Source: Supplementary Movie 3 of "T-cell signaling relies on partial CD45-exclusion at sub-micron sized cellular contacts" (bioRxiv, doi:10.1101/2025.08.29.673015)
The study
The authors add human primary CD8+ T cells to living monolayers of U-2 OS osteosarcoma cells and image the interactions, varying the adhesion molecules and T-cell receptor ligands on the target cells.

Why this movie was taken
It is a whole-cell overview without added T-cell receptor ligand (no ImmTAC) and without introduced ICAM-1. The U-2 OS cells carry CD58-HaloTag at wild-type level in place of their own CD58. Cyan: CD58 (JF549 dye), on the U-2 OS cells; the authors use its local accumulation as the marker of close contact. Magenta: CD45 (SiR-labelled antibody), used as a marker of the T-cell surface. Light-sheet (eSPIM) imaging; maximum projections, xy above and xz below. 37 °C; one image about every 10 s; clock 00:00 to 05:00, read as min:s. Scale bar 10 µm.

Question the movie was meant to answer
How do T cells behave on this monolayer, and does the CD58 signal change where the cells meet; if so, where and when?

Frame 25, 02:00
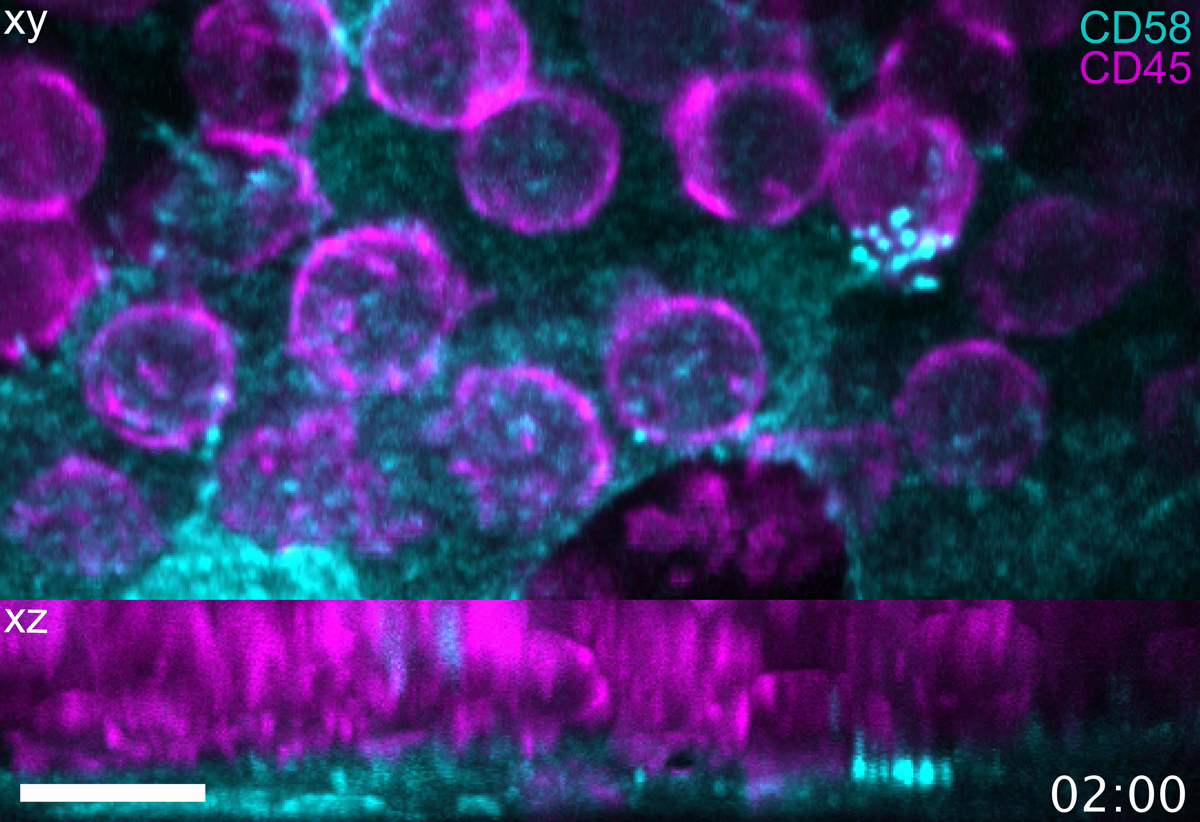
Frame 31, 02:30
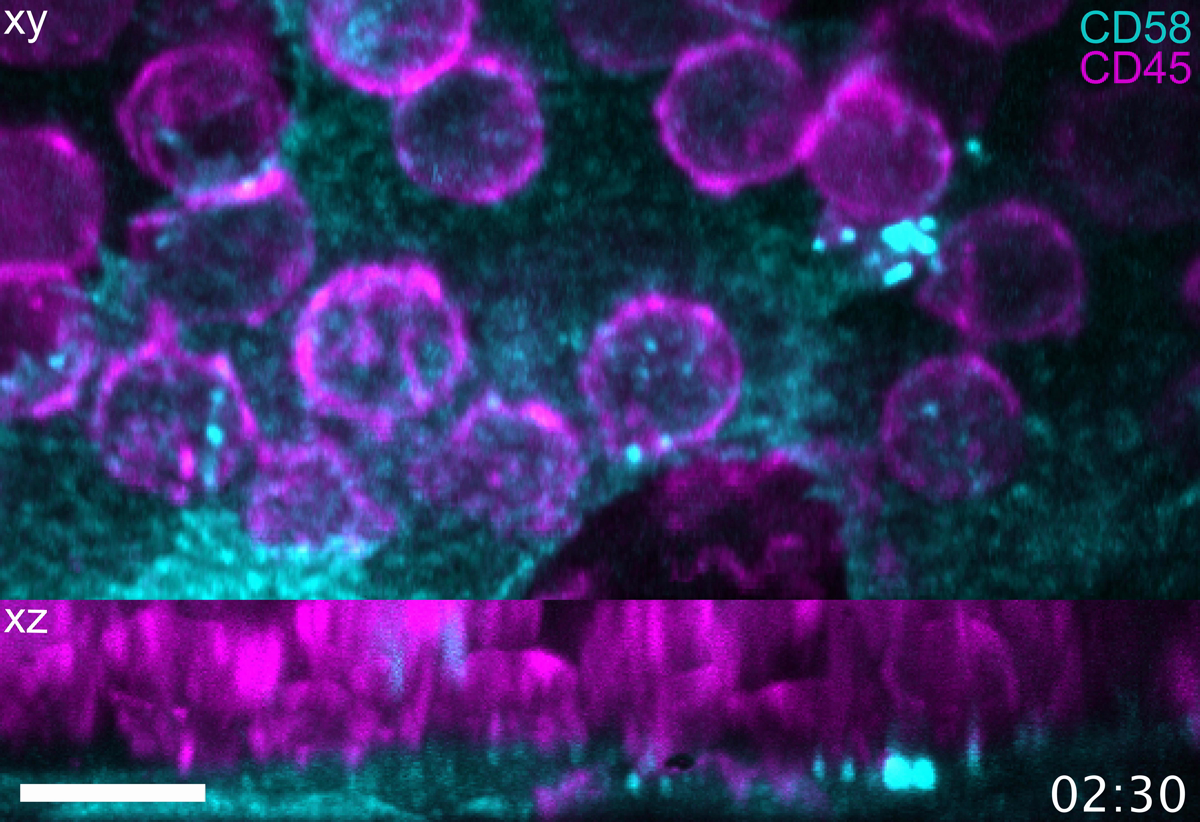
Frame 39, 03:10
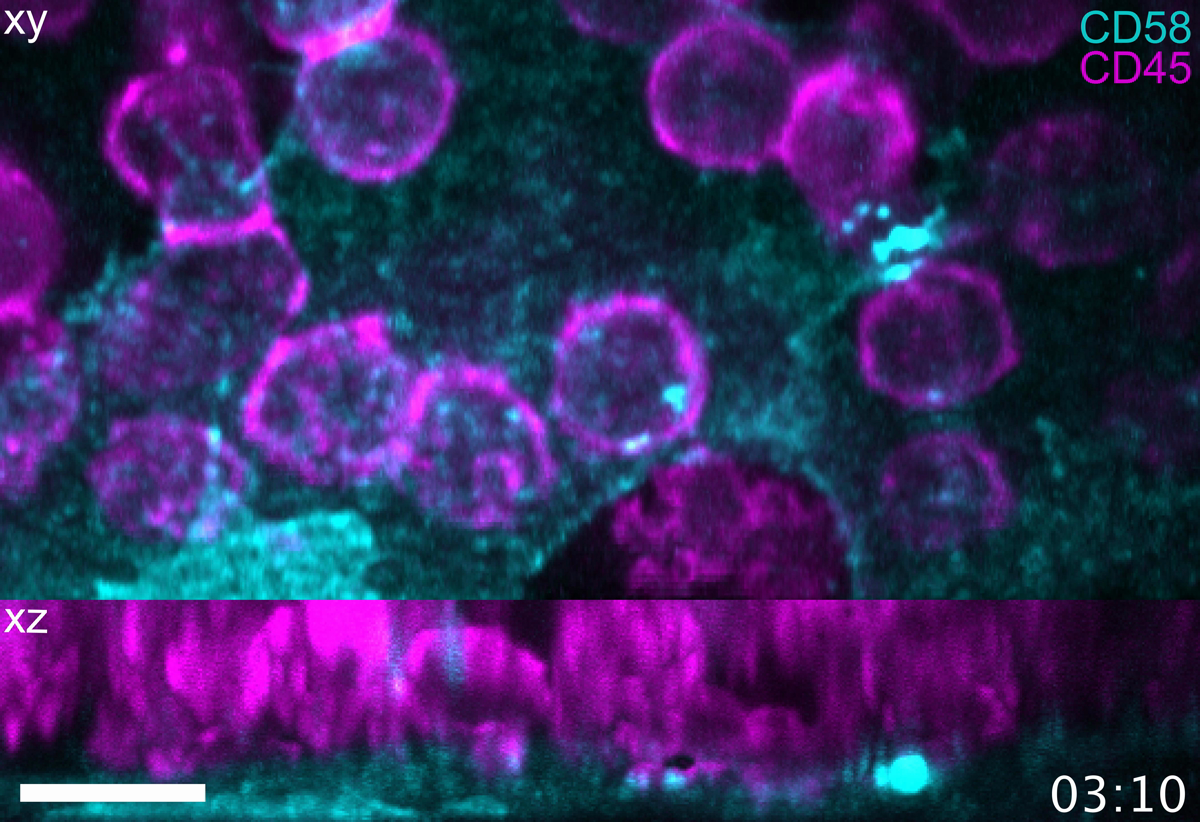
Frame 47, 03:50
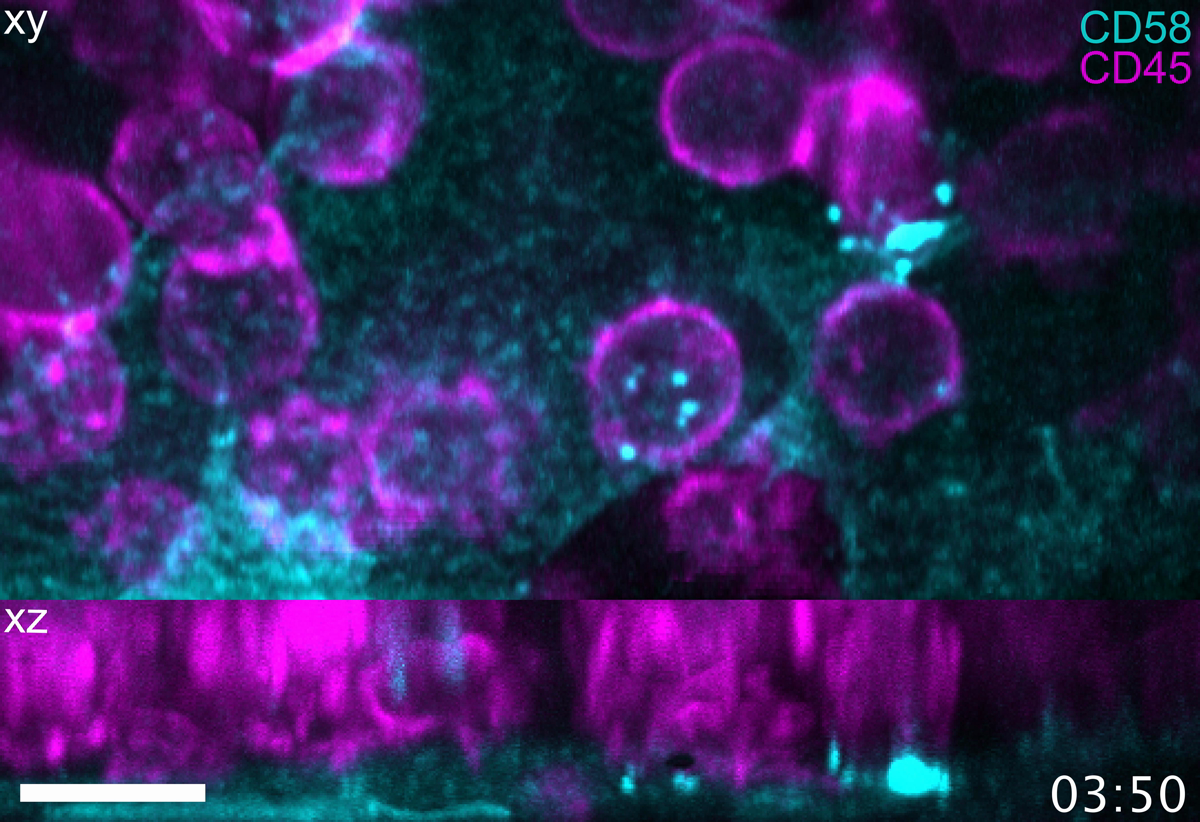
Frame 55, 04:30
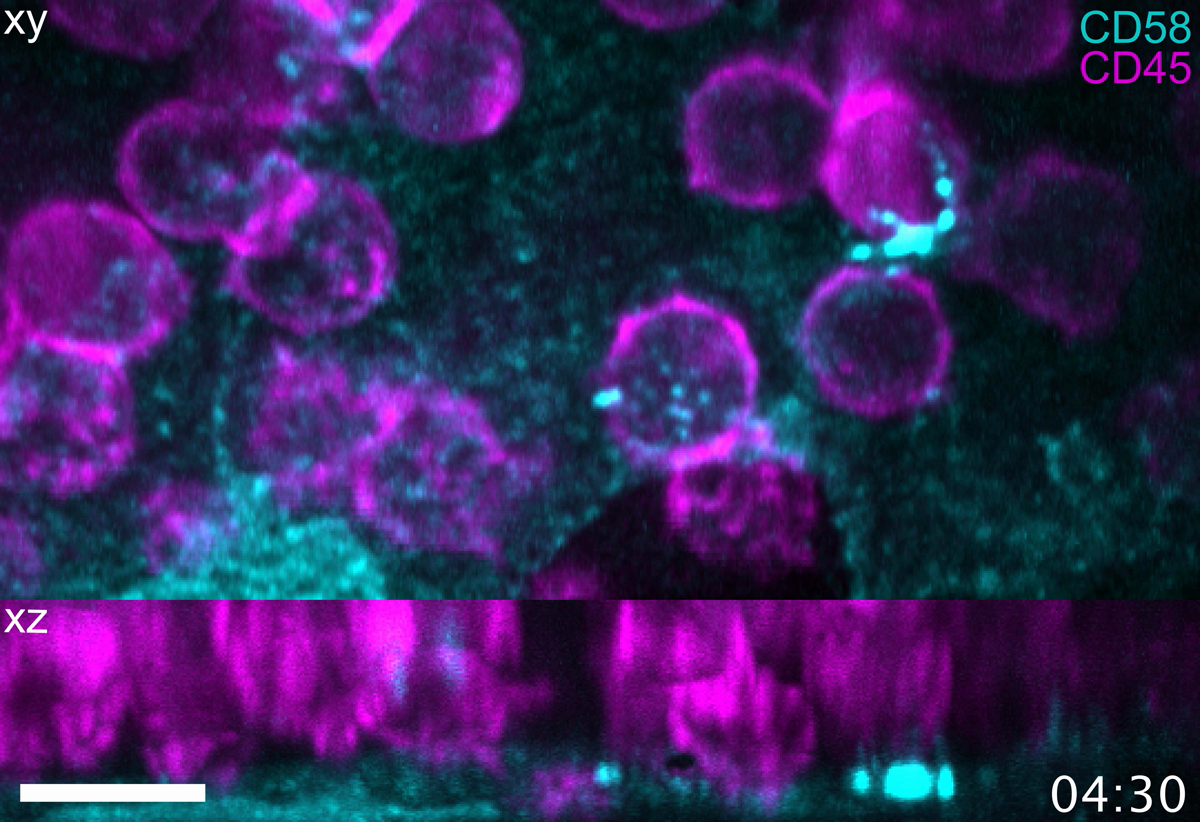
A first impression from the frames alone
One fixed site on the target margin seems to carry a CD58 spot from before the durable contact until the end. A small CD58 spot is visible near this margin at about 02:00-02:50, before the second cell's lasting patches. A spot occupies nearly the same monolayer position at 03:10-03:50, dims around 04:20-04:30, and brightens again there at 04:40-05:00 while the T-cell body shifts around it. It may be one site that waxes and wanes. If so, the target cell (a ridge, filopodium or pinned patch) would help decide where CD58 gathers, and the T cell would not decide it alone. Identity across the gaps between frames is inferred.

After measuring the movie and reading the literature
Adhesion spot stays put as T cell shifts
In one T cell in one movie, a bright patch of the adhesion protein CD58 keeps appearing within a micrometre of one place on the tumour cell while the T-cell body shifts by 2-3 µm, but it was not there before T cells came close, so nothing shows that the tumour cell chose the place.

What cannot be tested comes first. Whether the tumour cell helps decide where CD58 gathers needs a marker for its actin or membrane before T cells arrive, and CD2 in the T cell. Neither is in these movies. Everything below rests on one site, one T cell and one movie.

A T cell touching a tumour cell gathers the tumour cell's CD58 at small close contacts. The first reader proposed that one spot at the edge of a bare gap exists before the durable contact and waxes and wanes until the end.

The spot is real and recurs. After duplicate images were removed and drift checked, a CD58 peak lies within 1 µm of one position in 18 of 19 images from 120 to 300 s. Picking the best place by chance does not explain this: 300 random rotations gave at most 15 of 19. A contact that simply lasts longer than 30 s could also pass that control, and another place of the same cell reaches 15.

But it is not one steady mark. It is not persistently present in the 12 images before 120 s. From 120 to 160 s it jumps 0.6-0.9 µm per image. From 180 to 250 s (8 images) it is fixed, rms 0.23 µm, while the T-cell centre covers 2.6 µm in x. It fades at 260-270 s and a bright spot returns 0.85 µm away. Whether this is a return or a new contact is open.

Being fixed to the monolayer is ordinary here. Other spots of the same T cell follow the monolayer better than the cell (27/63 against 15/63 at 30 s), and fixed tracks occur in 3 of 3 other whole-cell movies. CD58 contacts persist even on fluid bilayers (PMC10036606). CD45 lies on or next to the spot at the times profiled from 140 to 240 s.

At 280-300 s the spot stays bright with CD45 at background, but CD45 signal is only 0.3-0.9 µm away, and a strict search for spots that lose CD45 finds few: 1 of 34, 1 of 195, 0 of 28 and 4 of 368 tracks in four movies, this site not among them. I therefore do not claim that contacts are left behind.

The paper reports transient, confined puncta and per-cell averages. Fig. S4n shows this field with the other cell marked, and Fig. S5g,h the ligand movies. No report of a fixed or recurring site was found. I judge an ordinary T-cell-started contact, held in place and re-formed nearby, most likely (about 60%, inferred); a target-side site about 20%.

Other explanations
1. Target-side site (ridge, filopodium, pinned CD58) helps decide where CD58 gathers, about 20%. For: 18 of 19 recurrence, above the rotation control; margin position. Against: no persistent spot in 12 of 12 earlier images; episode a moves up to 0.93 µm per image; c is 0.85 µm from b. Target actin/membrane test cannot be run.

2. Retained T-cell tip or tether, or deposited T-cell membrane, at 280-300 s, about 12%. For: spot bright with CD45 at background in 3 images; patches without visible CD45 in Supp. 7 by eye; CD45 scarce at microvillar tips (PMC8222282). Against: CD45>60 lies only 0.27-0.90 µm away; a strict CD45-then-gone rule does not flag this site and flags 1 of 34 main tracks (another patch), 1 of 195 in Supp. 4, 0 of 28 in Supp. 7, 4 of 368 in Supp. 8 at threshold 60, and at threshold 40 only 1 of 195 in Supp. 4.

3. Contact by a different T cell in or under the gap, about 5%. For: CD45 in the gap, a cell arriving at 280-300 s. Against: CD45 at background at the spot.

4. Artefact (drift, repeated frames, noise, hot spot), about 3%: drift at most 0.7 px, distinct images only, false-spot rate about 0.01.

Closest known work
Nearest: PMC10036606 (opened, passages): CD58 close contacts on bilayers persist in kymographs, longer with more CD58, also without agonist. Same: persistent CD58 contact without TCR ligand. Left as new here: one recurring place on a living target cell, in one T cell.

PMC8222282 (opened, passages): CD45 pre-excluded from microvillar tips; explains CD45-poor contacts. No site tracking.

PMC6128830 (opened, passages): CD2-containing microvillus particles left on antigen-bearing cells. Differs: antigen-specific, T-cell material imaged.

PMC12993941 (opened, passages): target-side anchoring of ICAM-1 shapes the synapse. Differs: ICAM-1, not CD58.

PMC11969063 (not opened; opening text in search): review of CD2/CD58 close contacts.

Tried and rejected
Stage drift: at most 0.7 px after 00:50. Duplicate frames removed. Spot moving with the T-cell edge: x slope 0.03 at 180-250 s, but y slope 0.47. Pre-existing spot: not found in 12 images. Chance overlap after picking the best site: rejected, 18 against at most 15 of 19. One continuous track: the linker (DoG>80, <0.6 µm, at least 8 images) does not return this site. Occupancy: top 0.9% of footprint for 120-300 s, only top 3.8% for 180-300 s at threshold 60. My first reading that the spot ends 1.0-1.7 µm outside the cell was narrowed: CD45>60 is 0.27-0.90 µm away. My visual reading that Supp. 7 repeats CD45 loss is not upheld by the strict rule, 0 of 28. The circle fit at 180 s was wrong in a check and refitted; the cell-frame figures of a check use the bad fit.

